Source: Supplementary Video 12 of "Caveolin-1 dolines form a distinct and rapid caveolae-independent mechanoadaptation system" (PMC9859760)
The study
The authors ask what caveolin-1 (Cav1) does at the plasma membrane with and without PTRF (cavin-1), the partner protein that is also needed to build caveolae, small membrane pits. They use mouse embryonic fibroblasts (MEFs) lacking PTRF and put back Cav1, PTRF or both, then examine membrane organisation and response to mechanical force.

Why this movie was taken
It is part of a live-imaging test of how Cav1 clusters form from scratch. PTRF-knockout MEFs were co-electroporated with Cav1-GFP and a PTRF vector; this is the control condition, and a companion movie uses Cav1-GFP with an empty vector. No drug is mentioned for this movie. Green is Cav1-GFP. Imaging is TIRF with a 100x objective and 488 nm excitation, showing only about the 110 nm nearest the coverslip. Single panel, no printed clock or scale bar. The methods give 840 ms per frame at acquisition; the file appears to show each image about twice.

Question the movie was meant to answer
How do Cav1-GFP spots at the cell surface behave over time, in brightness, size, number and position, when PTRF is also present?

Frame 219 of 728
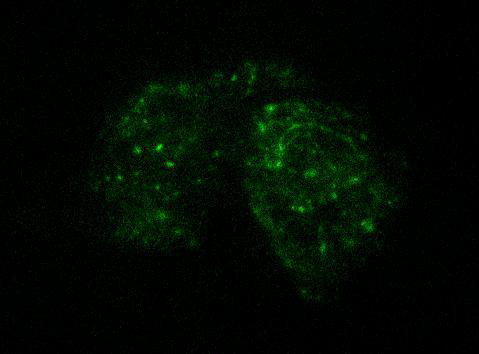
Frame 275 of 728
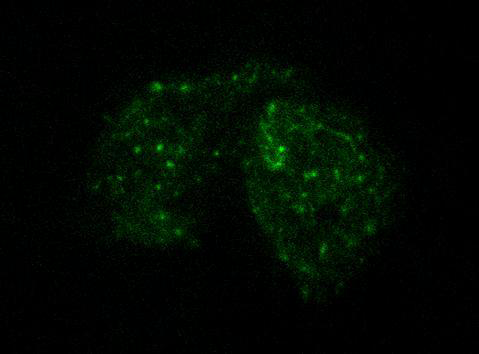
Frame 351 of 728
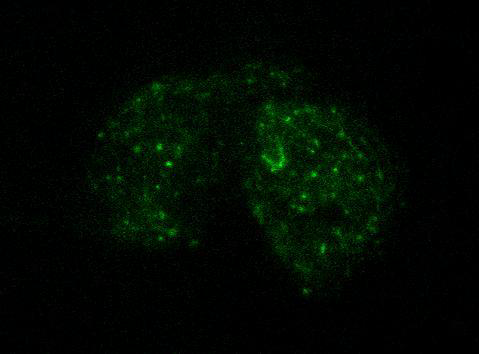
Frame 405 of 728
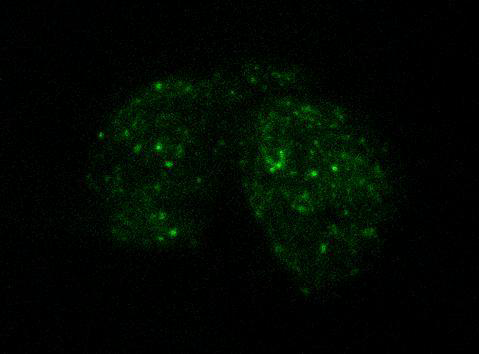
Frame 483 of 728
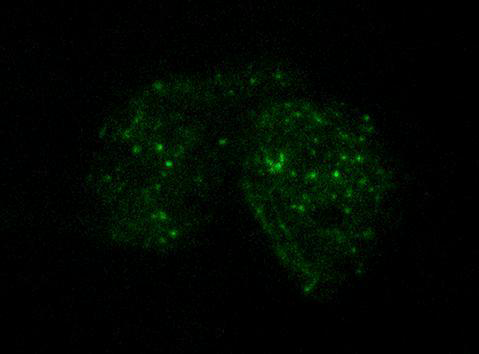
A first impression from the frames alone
Two fixed sites repeatedly bridged by a Cav1 strand. Seen: the base is rooted, as the notes say. The far end also seems fixed. The knobbed stalk tip stays at one place from about frame 602 to 727, and a bright upper inner spot lay within about one spot-width of that place at frames 219-275. The two sites are joined by a beaded chain around 275, a strand near 332 and a bright stalk at 602-697. Inference: one tubule may be strung between two lasting tethers, such as contact sites, adhesions or microtubule ends, and may empty and refill with Cav1. A freely growing tubule would not be expected to end at the same point each time. Alternatively, a permanent tubule sags in and out of the TIRF layer.

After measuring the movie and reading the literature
Caveolin strand gains steady knob, anchors unproven
In one cell, one bright caveolin strand reached the upper cell edge, briefly joined another strand there, and then kept a steady knob at its end, but whether that place is a fixed anchor that earlier strands also used cannot be told from this movie.

What could not be tested: the movie has one colour and one depth, so membrane continuity, breakage and tethering have no independent marker. A signal-conservation test for breakage came out against a simple retraction. End-tracking was not run in other movies.

The reader proposed that a caveolin strand is repeatedly strung between a base and a second fixed site. In this one cell I find one strong episode. From frames 597 to 717 a knob sits at (273.3,108.6) with scatter of 0.6 and 0.9 px, like ordinary stable spots. The earlier links, around 265 and 313, are weak: the knob and its two neighbours share the highest connectivity in 3 of 6 early bins, at only 2 grey levels in two of them.

The early spot is close, within 4.5 px of the later knob in 8 of 8 bins. Only 8.4% of rim pixels do as well, so crowding alone is not a comfortable explanation, although 6 of 18 persistent late sites, the knob included, share this property. Yet the early spot was moving, by about 7 px, and between 381 and 573 no peak lay within 3 px in any of 25 bins. A tether need not carry caveolin, so this gap does not exclude one.

The late episode is more complex than described. A rim strand was already present at 493-517. The base-rooted strand advanced and stopped near the knob site by 525-549. The two were continuous above chance in 3 of 6 bins at 541-581, and in 0 of 18 bins from 589 onwards. The front then lay at nearly the same place as before joining. That repeated stop favours a local hold, and counts against my first, simpler reading of a strand that runs past the site and breaks. Breakage, overlap of two separate strands, and lift-off from the TIRF layer all remain possible. The knob outlasts the lower stalk, which dims late; refilling was not seen.

The companion movie without PTRF also shows a bright mass with branching, changing strands, so strands as such are not special to this condition. The paper's figure for this experiment shows single-spot strips and mean intensity, not strands; Extended Data Fig. 7 and the supplement passages and page read add none. Caveolin-positive tubules radiating from perinuclear compartments and often targeting new focal adhesions are published in HeLa cells (PMC3531403), and recycling-tubule scission is established (PMC8353527).

What is left is one strand, in one cell, whose end stays put at the rim. Two lasting anchors are neither shown nor excluded.

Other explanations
(1) Two lasting tethers, repeatedly bridged. For: steady late end; front stops near one place before and after joining; early spot close in 8 of 8 bins; knob direction shares the top link in 3 of 6 early bins. Against: the early spot travels about 7 px, no Cav1 peak within 3 px in 0 of 25 middle bins, early strands with other ends by eye. A tether need not carry Cav1, so the empty interval does not exclude it. About 0.15.
(2) Late-only capture: the end is held at the rim from about 525-589 on, with no earlier use. For: knob SD below 1 px. No marker. About 0.35; overlaps the best explanation.
(3) Stalk and rim strand were always separate and only overlapped at 541-581. For: rim strand seen first at 493-517; continuity in only 3 of 6 bins. About 0.35.
(4) Part of a tubule lifts out of the TIRF layer. For: signal not conserved. Controls were not flat: mean of the right cell was steady (22.1-24.1), but spot (300,208) fell from 53.5 to 32.4 over 549-645 and (287,120) fluctuated between 21.1 and 37.4. About 0.3. A single permanent path cannot explain the differently routed early strands.
(5) Chance coincidence of early spot and knob: 8.4% of rim pixels qualify; the site was also chosen after looking. About 0.3.
(6) Guidance along a track or the rim: untestable.
(7) Drift, duplicated frames, saturation: rejected. Items overlap and do not sum to 1.

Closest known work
Nearest, opened in passages: PMC3531403. HeLa cells re-plated on fibronectin: Cav1-mRFP and alpha5-integrin on membrane tubules extending radially from perinuclear compartments in 20% of cells, frequently targeting newly re-formed focal adhesions; Cav1 recycling needs microtubules. Same: live Cav1-positive tubules from a central mass, with preferred peripheral targets. Differs: cell type, spinning disk, no joining and parting of two strands, no steady knob, no repeated bridging reported in the passages read.
PMC8353527, opened in passages: recycling tubules require scission; only 6/325 GFP-Rab11 tubules over 2 um lasted over 100 s in controls. Same: tubules from endosomes; differs: marker.
Abstracts only: PMC5144149, overexpressed Cav1-GFP in a perinuclear aggresome, a caution about the base; PMC4214196, recycling tubule vesiculation.
Left as new: a single instance, with PTRF co-electroporated, of a Cav1 strand that parts from a rim strand and keeps a steady end; no report of repeated bridging was found in seven searches.

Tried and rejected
My own first claim that the strand 'runs straight through' the knob site for all of 537-581 is withdrawn: continuity held in 3 of 6 bins. My use of the 501-513 end as a different end point is withdrawn: it is the advancing front. Breakage as shown fact is withdrawn: signal was not conserved. Automatic skeleton ends were unusable. The (269,124) track jumped to its neighbour. Knob-site fits at 301-361 had implausible widths. Front values at 557-565 (s=20) reflect a dim lower stalk, not a tip; the front printout after 637 was cut off, as was the site-reuse listing at threshold 25.

